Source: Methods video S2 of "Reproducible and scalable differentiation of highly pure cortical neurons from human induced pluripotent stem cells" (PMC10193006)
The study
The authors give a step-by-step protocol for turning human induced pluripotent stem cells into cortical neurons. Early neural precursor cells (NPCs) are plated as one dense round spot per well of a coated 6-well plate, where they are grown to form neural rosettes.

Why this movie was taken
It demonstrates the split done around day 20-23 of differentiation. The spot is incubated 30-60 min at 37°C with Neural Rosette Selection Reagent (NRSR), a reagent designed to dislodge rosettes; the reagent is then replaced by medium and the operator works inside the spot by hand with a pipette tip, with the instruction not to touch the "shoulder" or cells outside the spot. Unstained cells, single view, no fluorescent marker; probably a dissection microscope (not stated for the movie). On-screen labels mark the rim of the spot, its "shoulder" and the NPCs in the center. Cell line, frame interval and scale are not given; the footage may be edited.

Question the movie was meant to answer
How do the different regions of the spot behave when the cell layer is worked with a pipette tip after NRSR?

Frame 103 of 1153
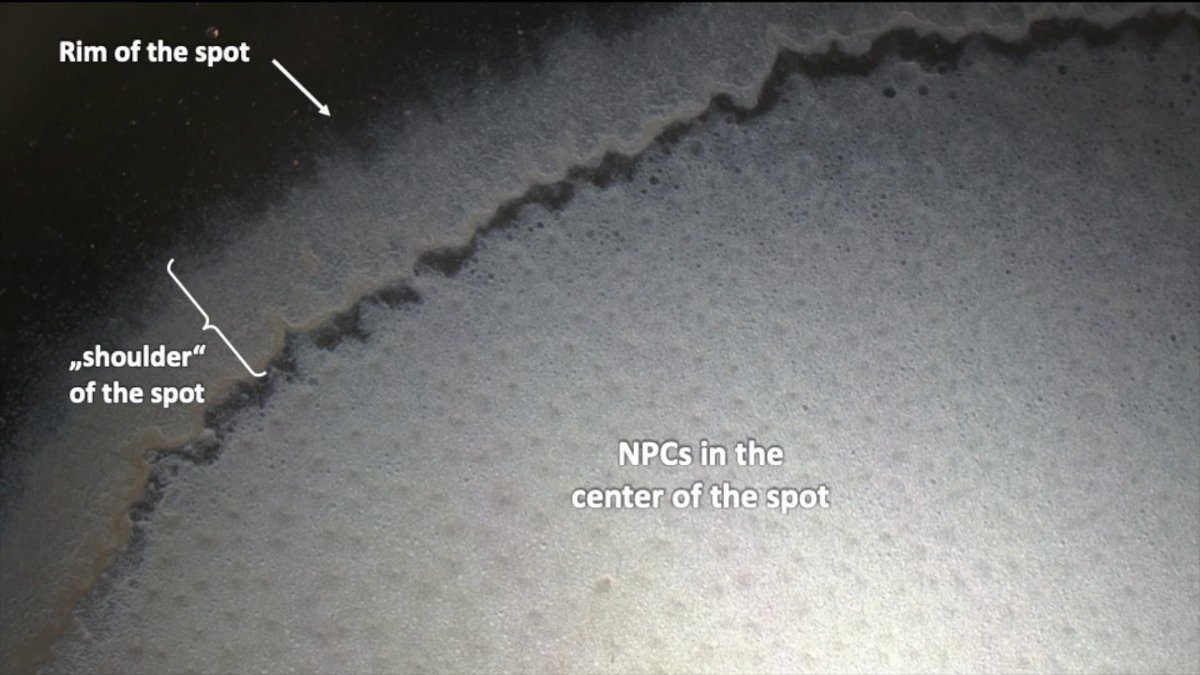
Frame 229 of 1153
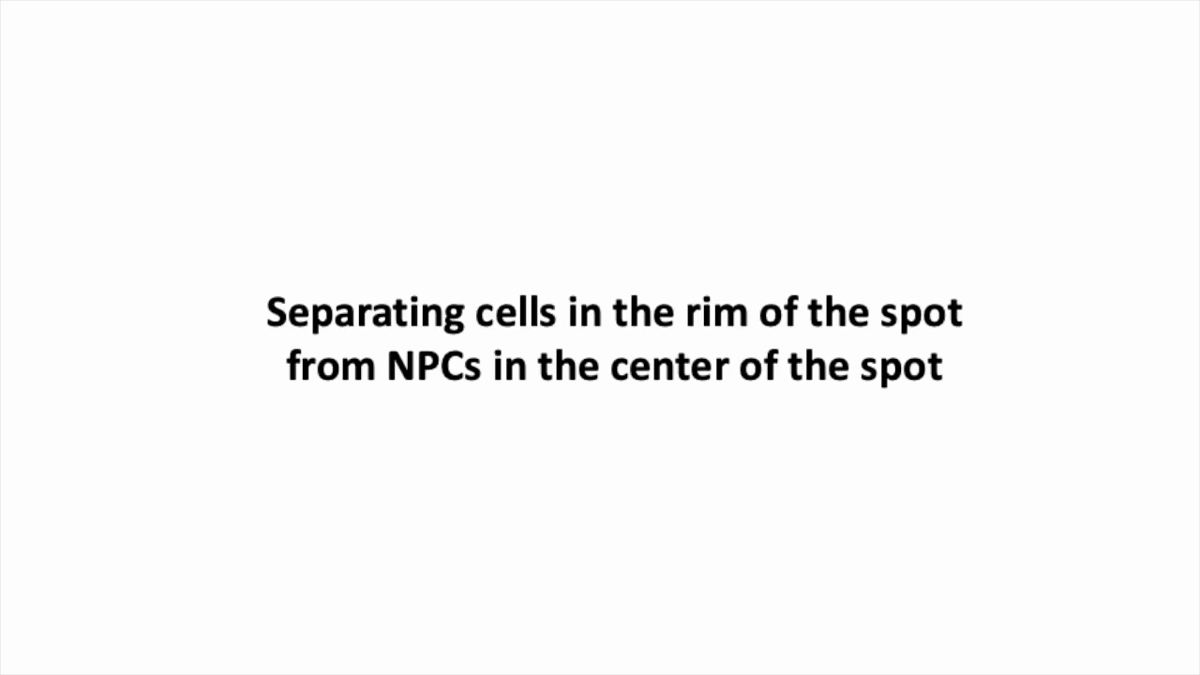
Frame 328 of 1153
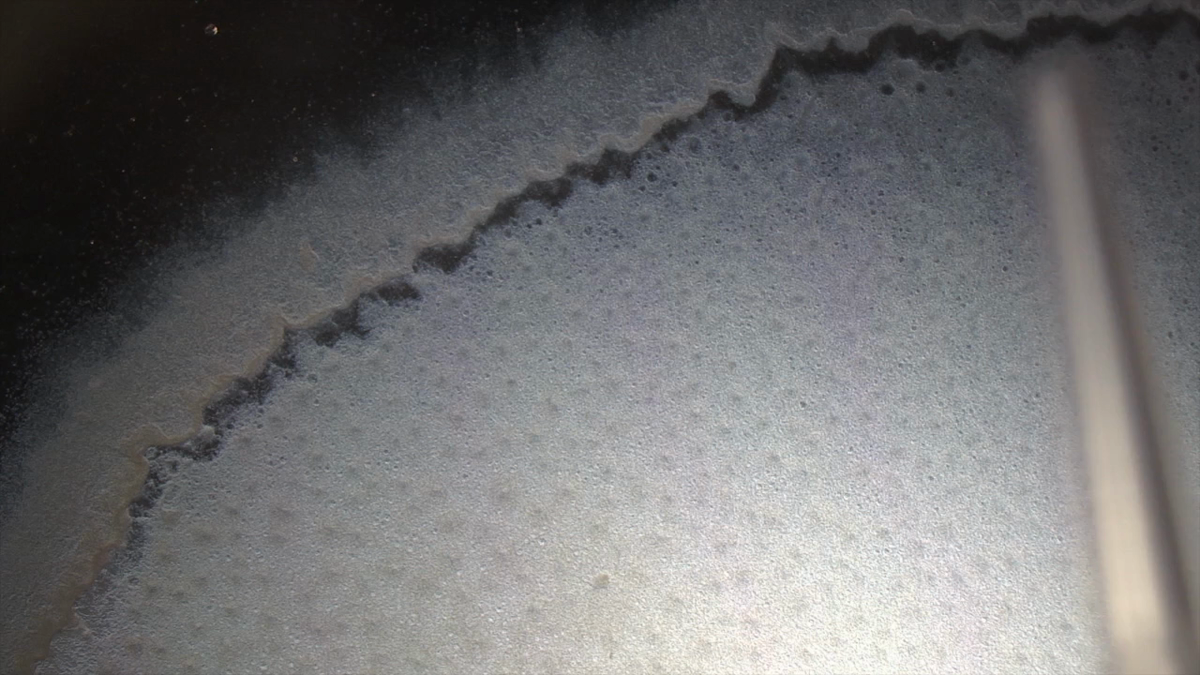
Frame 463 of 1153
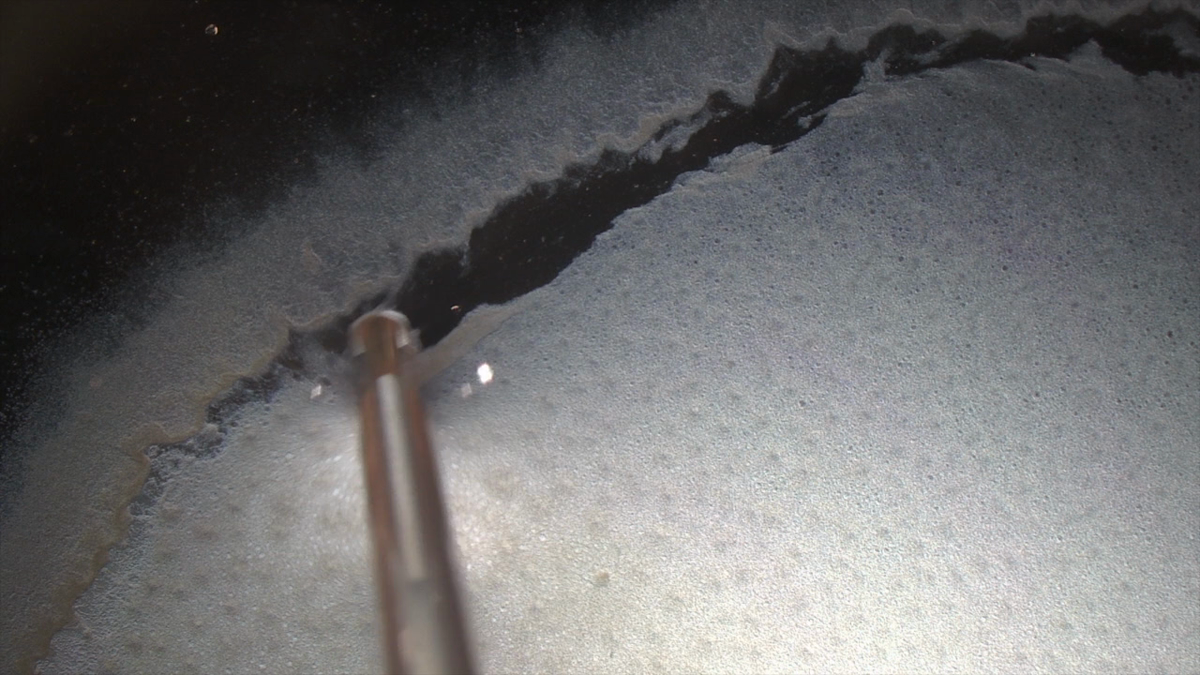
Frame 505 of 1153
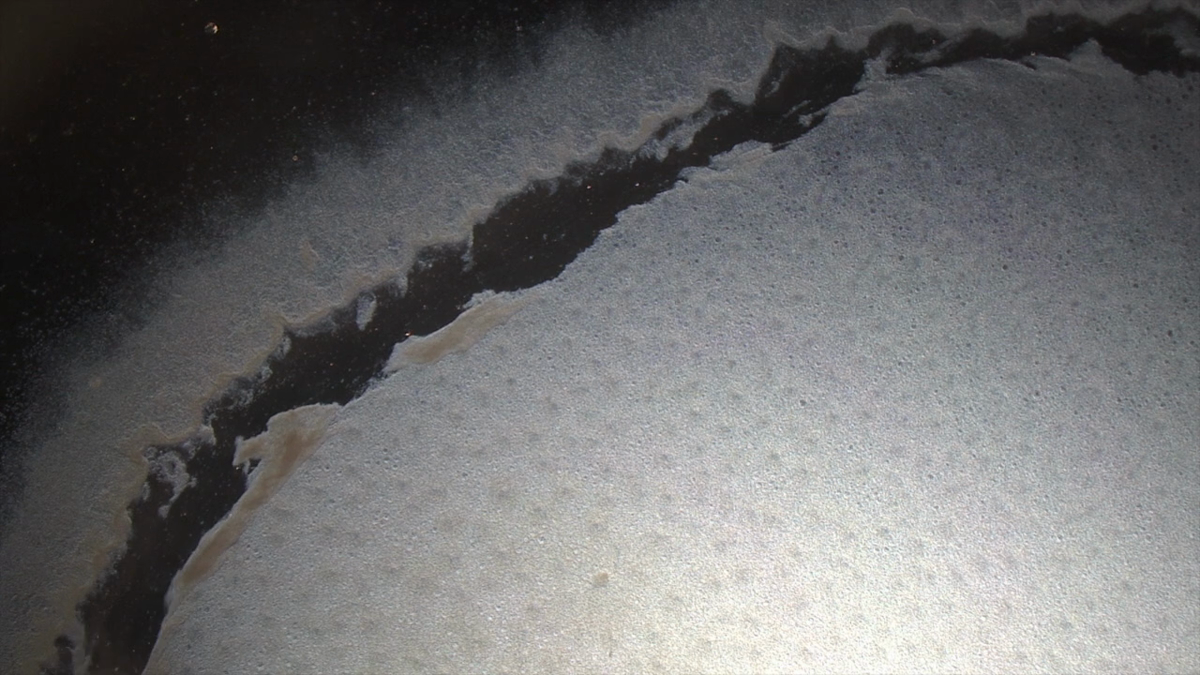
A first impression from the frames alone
A scalloped cleft already separates center from shoulder before any tip contact is shown. Frames show: the cleft follows the center-shoulder boundary, has ragged lobed sides, and fades where the two regions still meet. It keeps this outline until the tip arrives, and the tip's own track (431-463) is wider and smoother. Inference: the boundary is an intrinsic weak line, where adhesion, tension or cell identity changes and which NRSR opens without manual force. Earlier scoring or edited order is not excluded.

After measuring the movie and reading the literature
Gap precedes the pipette at the spot's shoulder
In the one spot filmed, after a rosette-loosening reagent and before the pipette tip is seen to touch the cells, a ragged gap already runs along most of the line between the wanted neural precursors and the unwanted edge cells, but the movie cannot show when or why it opened.

This is one field of one spot, and the movie has no untreated control, no time-lapse through the reagent and no staining. What follows can establish that a gap exists, not why.

The movie shows a spot of human neural precursors after a reagent that loosens rosettes. The first reader saw a ragged gap between the center and the outer 'shoulder' before the pipette tip touched the cells. It is there. On an image straightened along the boundary, a dark band is open in 81% of columns (54-94% across cutoffs), and the same test finds none in center tissue further in. At the upper right it is continuous and nearly as dark as plate bared by later scoring. To the left it turns grainy, with cells apparently left in it, and at the lower left it ends.

Three results cut against the first description. The labelled opening clip is a still, so live footage before contact is only about 15 file frames. Just ahead of the moving tip the gap closes rather than keeping its outline, which suggests that the center sheet is loose. And the tip's track is wider but smoother only on its center side; the shoulder side is largely the old edge, with remnants stuck to it.

What opened it? The gap follows the shoulder's inner edge, where a brown ridge continues even without a gap. This supports a real boundary that parts preferentially. The missing flaps and streaks argue against earlier scoring. The paper's pictures of this boundary at day 10 and around day 23 show no gap, hinting that it opened during treatment, but they are other fields.

The claim that the reagent did this without force is untested. The protocol sucks off the reagent and adds medium before the tip work, and flow could tear a loosened line. The two edges match only weakly, so a crack, cell loss and merging holes all remain possible. Adhesion, tension and cell identity cannot be told apart.

The paper already says that the shoulder separates rosettes from neural crest and other cells, and that the reagent separates rosettes from undesired cells. The nearest independent paper, PMC4148335, used the same reagent to detach rosettes selectively. What I did not find in print is the gap itself along this line before manual cutting. Neither of the two other movies I opened can test it.

Verdict: a real, well-localized feature in one spot, most likely the expected action of the reagent at a known boundary, perhaps helped by the fluid change. Useful to an operator, modest as biology.

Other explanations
1. Already present before NRSR as a gap or low-density trough (about 0.2). For: ridge present without a cleft, grainy floor, holes near the edge. Against: Figs 1G and 2C show continuous cells across the line, but in other fields, and 1G at day 10.
2. Fluid flow while exchanging NRSR for medium tore a loosened line (about 0.35, overlapping the best explanation). For: step 15d. Against: nothing in the movie excludes it.
3. Earlier, unshown tip scoring (about 0.08). For: edited file; the cleft runs out of the frame at full width at the upper right. Against: scalloped edges with no flaps, streaks or stuck strips, unlike the shown track.
4. Shadow of a thick ridge, not a gap (about 0.05). Against: at the upper right the floor matches the same pixels after scoring (38 vs 35), and the ridge at the lower left has no dark band beside it.

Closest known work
PMC4148335 (opened, passages; its Figure 5B not viewed) is the nearest independent paper: the same commercial reagent selectively detaches rosettes, and neural-crest-like cells around rosettes are scraped away by hand. Same principle; the passages read describe no large spot and no cleft at a boundary. PMC10193006 (source, opened): same spot and boundary, separation by NRSR stated; no pre-tip cleft described. PMC10041596 (opened, passages): manual picking at rosette edges, no gap. PMC3046958 (opened, passages): Eph/ephrin-driven detachment at the frog ectoderm-mesoderm boundary; analogy only. PMC3401209: search listing only. Left as new: only the place and timing, a visible cleft along the shoulder line before the shown tip contact, in one spot.

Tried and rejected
Cleft widening between the labelled and action clips: rejected, shared affine offset. Clean tear with matching edges: only weak match. Hole coalescence along the whole cleft: no hole gradient in the right third. Brown ridge as a curl made by the opening: not favored, strongest where there is no cleft. Smooth circular arc: the 1.6 px fit was to my own hand-placed guide curve; the measured midline gives 8.1 px, so I dropped it. Narrowing ahead of the tip as general glare: not supported. Scale is not given, so sizes stay in pixels. Eight literature searches found no such cleft in titles or openings.

